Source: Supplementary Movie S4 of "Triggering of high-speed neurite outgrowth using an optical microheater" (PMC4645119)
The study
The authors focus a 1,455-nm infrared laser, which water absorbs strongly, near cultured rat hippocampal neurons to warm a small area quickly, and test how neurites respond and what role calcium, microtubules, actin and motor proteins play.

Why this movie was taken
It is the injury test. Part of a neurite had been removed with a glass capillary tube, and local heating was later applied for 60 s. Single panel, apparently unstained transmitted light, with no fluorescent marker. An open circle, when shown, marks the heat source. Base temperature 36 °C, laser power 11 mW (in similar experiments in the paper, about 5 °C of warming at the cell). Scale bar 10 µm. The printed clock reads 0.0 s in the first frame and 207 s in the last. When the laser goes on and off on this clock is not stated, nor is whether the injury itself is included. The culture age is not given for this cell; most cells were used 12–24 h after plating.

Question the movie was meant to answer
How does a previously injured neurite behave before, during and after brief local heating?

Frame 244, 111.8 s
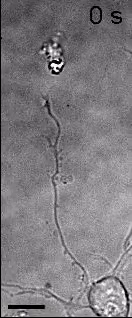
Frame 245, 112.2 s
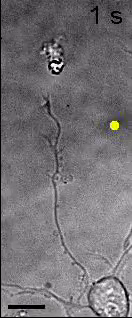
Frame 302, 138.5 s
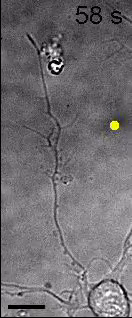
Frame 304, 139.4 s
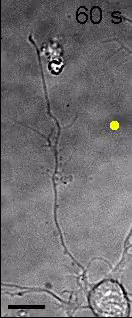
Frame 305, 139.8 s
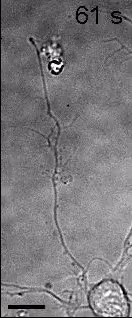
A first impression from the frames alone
A stalled, recently severed neurite breaks into outgrowth within seconds of warming, about 40 times faster than its own regrowth. Seen: in the minute before zero the growth cone cycles with almost no net advance. After the heat marker appears, the leading filament gains about 5 µm by 11 s and about 18 µm by 36 s. The same neurite regrew about 14 µm in 30 min unheated (about 0.5 µm/min). Inference: a simple Q10 effect of about 5 °C on polymerisation or motors would be expected to give a modest speed-up, so release of a stored pool, a brake or a threshold is more likely than uniform acceleration. Injury did not abolish the response.

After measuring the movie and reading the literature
Warming makes a cut neurite shoot out
About 30 minutes after being cut, one nerve-cell branch that was only waving its fingers in place grew about 17 micrometres within a minute of being warmed, as uncut branches do; the authors themselves reported this.

What could not be tested comes first. Only one severed neurite, warmed once, is shown: 1 of 1. There is no sham, no graded step and no marker, so its mechanism is open. My own favoured reading, that heat prolongs protrusions rather than speeding them, did not pass a direct test.

A hippocampal neurite was cut with a capillary and filmed again about 30 minutes later with a small new growth cone. In the 63 s before heating its leading edge cycled over about 4 µm with almost no net gain. After the laser marker appeared nothing moved clearly for two seconds; the lead filament then advanced from 3-6 s, gaining about 5 µm by 12 s and 16-18 µm by 33-36 s, the last read by eye. Debris beside it stayed within 0.3 px. After cooling, swellings moved back at about 0.1 µm/s. The first reader's observation is correct.

The '40 times' is arithmetically fair but divides a burst by a half-hour average that includes resealing and rebuilding. The same unheated tip already protrudes at about 0.45 µm/s for 5-6 s, yet over 30 s it makes at most 0.08 µm/s, against about 0.44-0.49 during heating. The paper's EB1 speeds, 0.32 rising to 0.49 µm/s, are of the same order. So the ratio alone does not demand a stored pool or a brake. Whether duration or speed changes more is unresolved: advancing runs were 8-12 s before and 10-12 s during heat, with the heated trace compromised by debris, and a side branch appeared faster when heated.

Injury is not needed for the response. By eye, at least one uninjured cell extends during warming in 5 of 5 other movies, and not in the single flow-only panel. Automated measures there failed and are not counted.

The source paper reports the result. Supplementary Fig. S3 shows this very cell and its legend calls the regrowth 'remarkable'. Fig. S7 puts the highest rate in the first minute. Fig. 2 shows a graded dependence on the step. The Discussion argues that the rapid rise is the trigger and that polymerisation alone is insufficient, close to the first reader's inference. A later review gives the cytoskeletal explanation.

Verdict: real and already published. Only a second-scale trace and a same-tip control are added, from one neurite.

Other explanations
1. Stored pool, brake or threshold, as the first reader proposed (0.15 as a contributor). For: the authors argue that the rapid step rather than absolute temperature is the trigger, that polymerisation temperature dependence alone cannot account for the growth, and growth slows after the first minute of 3-min heating. Against: length is graded with ΔT in Fig. 2c, although zero responders at low ΔT leave a soft threshold possible; the 40-fold argument compares a burst with a 30-min average. Untested here.
2. Longer-lived protrusions rather than faster ones (0.3 as the main change). Mixed evidence, see above.
3. Uniform Q10 speed-up alone (0.1). EB1 rises only 1.5-fold, too little for net length; the S4 left branch is compatible with some speed-up.
4. Injury-specific response (0.03). Uninjured cells respond alike; there is no matched comparison.
5. Convection (0.02). Flow alone 2.7 ± 2.3 µm versus 10.7 ± 3.6 µm with heat in the paper; none seen in the flow panel.
6. Drift, splice or subtraction artefact (<0.01).
7. Chance burst at laser onset (<0.03): nothing comparable lasts 20-30 s in the 63 s before heating, but it is one exposure.
Shares of 1-3 overlap and do not sum to one.

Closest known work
NEAREST, opened: PMC4645119, the source. Same cell, same finding and nearly the same inference. What is left as new is only a second-scale trace, a 35-40-fold ratio and a same-tip unheated comparison, n=1.
PMC8921355 (passages read): review crediting the outgrowth to heat-accelerated polymerisation of actin and microtubules and sliding by motors, independent of TRP channels; injury not discussed in those passages.
PMC11082174 (passages read): 30-min local nuclear heating of PC12 cells promotes neurite outgrowth scored later; other cell, much slower.
PMC4962095 (search abstract only; also described in PMC8921355): near-infrared heating repels growth cones; opposite sign.
PMC5779230 (search abstract only): laser axotomy of CNS axons and growth-cone reformation; no heating mentioned.

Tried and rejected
A geodesic ridge tracker broke at dim gaps. Row trackers lock onto debris or lose the faint filament after about 24 s; the apparent 12-24 s plateau is partly this limit, so no two-step burst is claimed. Ridge-area count in other movies failed its positive control. Kymograph fronts for the S4 side branch, both S3 processes and the S2 neurite missed faint growth or jumped (S2 steps of 3-8 µm), so their numbers are not used except the unheated maxima of the S4 left branch and S3 lower filament. The persistence-over-speed reading, which I had favoured at about 0.8 inside my explanation, was tested in a check, not supported, and cut back.

